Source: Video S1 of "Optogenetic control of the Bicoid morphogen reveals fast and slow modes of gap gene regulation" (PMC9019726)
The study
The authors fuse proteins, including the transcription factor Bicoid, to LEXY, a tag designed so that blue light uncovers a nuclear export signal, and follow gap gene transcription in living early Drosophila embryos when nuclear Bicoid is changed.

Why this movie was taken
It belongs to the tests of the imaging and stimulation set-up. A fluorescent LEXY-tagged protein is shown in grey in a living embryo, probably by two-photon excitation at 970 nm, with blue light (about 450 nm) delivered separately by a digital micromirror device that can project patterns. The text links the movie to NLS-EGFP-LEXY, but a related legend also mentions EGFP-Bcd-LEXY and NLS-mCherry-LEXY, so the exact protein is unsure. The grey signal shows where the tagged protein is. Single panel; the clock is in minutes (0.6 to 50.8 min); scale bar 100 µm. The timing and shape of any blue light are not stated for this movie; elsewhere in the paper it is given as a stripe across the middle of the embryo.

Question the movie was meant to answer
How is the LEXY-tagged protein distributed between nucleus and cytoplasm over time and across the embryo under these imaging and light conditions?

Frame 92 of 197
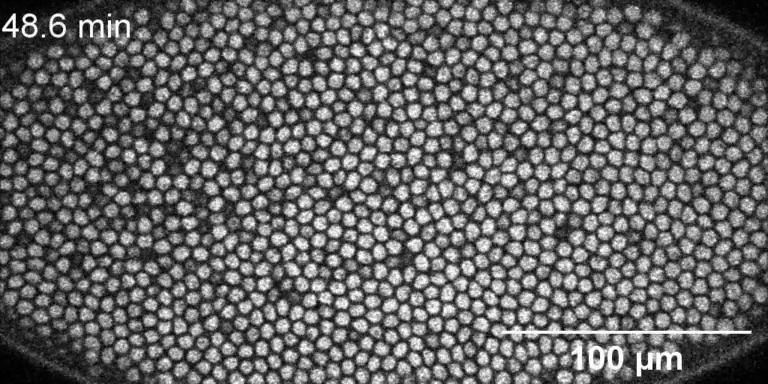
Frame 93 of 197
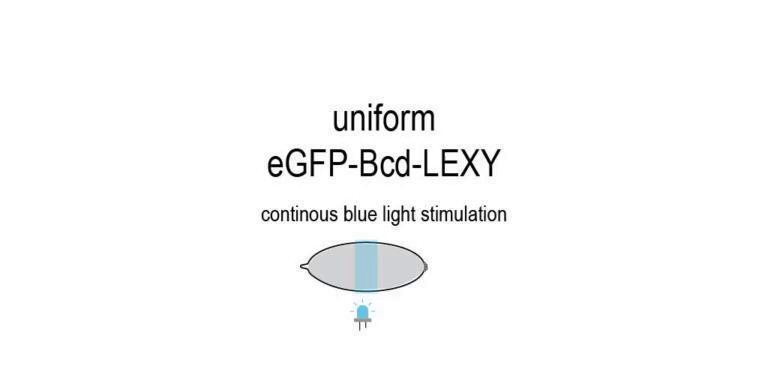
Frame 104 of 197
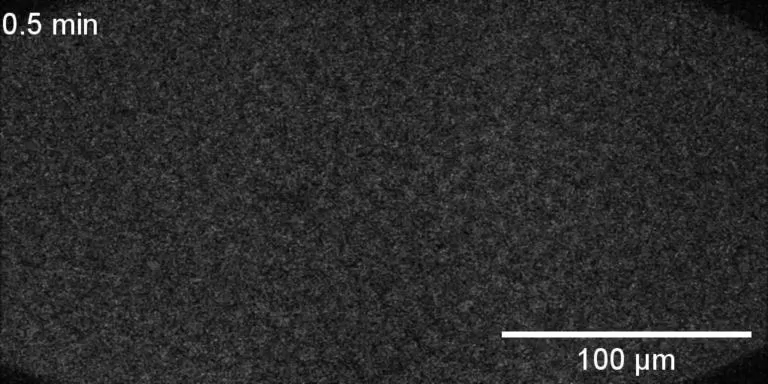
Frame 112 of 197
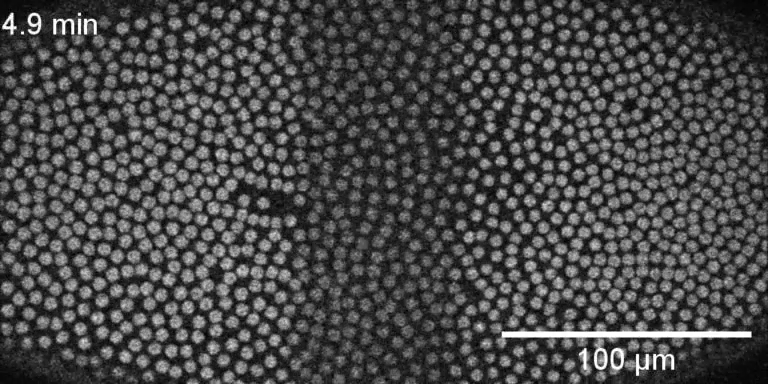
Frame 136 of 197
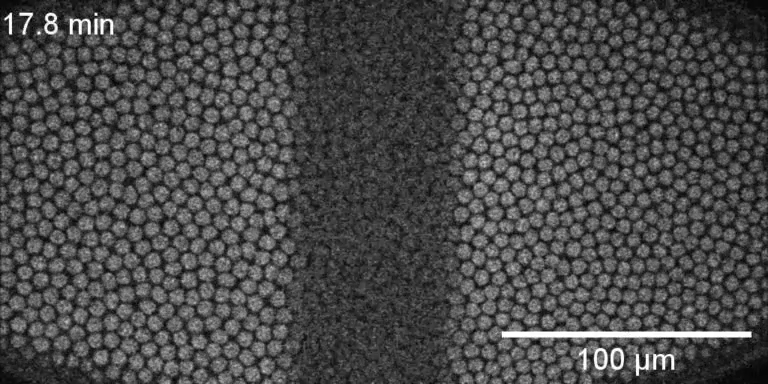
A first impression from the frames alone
Lit nuclei first fill, then empty over many minutes under nominally continuous light. Seen: stripe nuclei become clear dim discs by 4.9 min, with signal well above their cytoplasm, lose much of that excess by 7.6 min, and nearly merge with cytoplasm by about 13 min. Known: LEXY cargo in cultured cells leaves with a half-time under a minute, and more slowly when bound to DNA. Inference: the overshoot means import exceeds export just after envelopes reseal and the balance shifts later. Export may mature later than import after mitosis, falling import may let a constant export rate dominate, Bicoid may be retained on chromatin, or the light may be weak. A lag between import and export competence after mitosis would be a general property of new nuclei.

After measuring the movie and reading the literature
Bicoid briefly refills lit nuclei after division
Even under blue light meant to expel it, tagged Bicoid briefly builds up in newly formed fly embryo nuclei and then drains over several minutes, as the source paper's supplement already reports and plots.

The cause is untested: there is no DNA-binding mutant, no exact light record and no single-nucleus rate in the stripe, and one lit embryo was filmed. What is seen is clear. As nuclei re-form, those under a blue stripe labelled continuous fill with eGFP-Bcd-LEXY and then empty. Their excess over cytoplasm rises from a noise floor of about 20 to 65 at 4.3 min and falls to about 27 by 11-13 min. All 15 of 15 stripe blocks lose more than half of their peak excess, ending at a median of 0.13, against 4 of 30 flank blocks, median 0.54. A less biased measurement agrees after 6 min and shows that a small nuclear excess persists. Only one stripe nucleus could be tracked.

Much of this is not caused by light. Dark flanks and the unlit embryo also overshoot and decline. Stripe and flanks decay with similar constants, about 2.2-2.8 and 2.6-3.5 min, one flank fit being unconstrained. This suggests that loading at nuclear formation, then growth or settling, sets much of the pace (inference). Light lowers the level reached: the stripe-to-flank ratio falls, whereas the same ratio in the unlit embryo stays at 1.04-1.08 in 10 of 10 sampled frames.

Was the light late? Stripe edges are sharp by 4.3 min, when the stripe is at its peak and half as bright as its flanks, but weak at 3.8 min. The movie alone does not prove earlier light. The paper's plot helps: the bump appears in NC13 and NC14 of a constantly lit region.

The paper already reports this. The Fig. S3d legend states that EGFP-Bcd-LEXY enriches transiently after division even in continuous blue light, cites Movie S1, and suggests that Bicoid stuck to DNA is carried in. NLS-mCherry-LEXY in the same lit region barely rises, which speaks against a general export lag, though its slow import makes the test weak. Figs 2, 4, S1 and S4 add context but no further trace of it.

What is left is a rough rate. The ratio decays in about 2.7 min, against 0.5 ± 0.2 min for mid-NC14 export. Different embryos, possibly pulsed light and the similar dark decay leave this open. Videos S2 and S3 cannot test it. Dorsal-LEXY re-enters nuclei under light, so a lit nucleus is a balance of traffic. The finding is real and already in print.

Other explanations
1. Export matures later than import in all new nuclei: about 20%. For: stripe/flank ratio decays with 2.7 min, slower than 0.5 min in mid-NC14. Against: NLS-mCherry-LEXY in the same lit region barely rises, and dark flanks decay at a similar pace. The reporter imports slowly, so this is weak exclusion.

2. Light began only near 5 min: about 8%. Against: stripe excess already at about half the flank level with sharp edges at 4.3 min (85, 73, 48 across the left edge; 44, 51, 73 across the right), at the peak and not after it; Fig. S3d shows the bump in NC13 and NC14 under constant light. For: at 3.2 min the profile is a smooth division-wave gradient and at 3.8 min the left step is weak, so this movie does not prove light was on before about 3.8 min.

3. Weak or pulsed dose: about 10% as main cause. Table S3 lists 5 pulses of 40 ms at 100 µW/cm2 for this construct in S3c-d. It fits the residual nuclear excess, but constant dose alone gives no drain.

4. Dilution, bleaching, focus or scaling alone: about 2%. These may explain the shared decline, not the fall in stripe/flank ratio or the flat ratio in the unlit embryo.

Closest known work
Nearest: PMC9019726 (source; passages, supplement and figures opened): same construct, same movie, same transient, same DNA-sticking suggestion. Left over: only a rough decay constant and the comparison of lit and dark decay, from one embryo.

PMC11574349 (Dorsal-LEXY; abstract and passages opened): Dorsal re-enters rapidly under blue light; no post-mitotic overshoot in the passages read.

PMC11993255 (Dorsal-LEXY; passages opened): export in chosen cycles; no post-division refill in the passages read.

PMC8387026 (iLEXY; passages opened; abstract): t1/2 under 30 s, protein-dependent retention; mitotic cells excluded from the analyses read.

PMC4748110 (LEXY; abstract seen only, not opened): the original tool.

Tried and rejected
Same-frame masks give a false excess of about 20 in mitotic frames, so a floor was subtracted. Next-frame masks cut that bias but fail before about 6 min because nuclei move. Early-frame fits (stripe 4.4 min, flanks without sensible values) were replaced by fits from 5.9 min; the right-flank next-frame fit is still unconstrained (10.7 ± 11.4 min). Tracking kept only 1 stripe nucleus. My first claim of a clear stripe edge at 3.8 min was too strong; it is weak at 3.8 and sharp at 4.3 min. S2 and S3 cannot test it. Searches for post-mitotic export lag listed no closer case. PMC2253672 was not available.

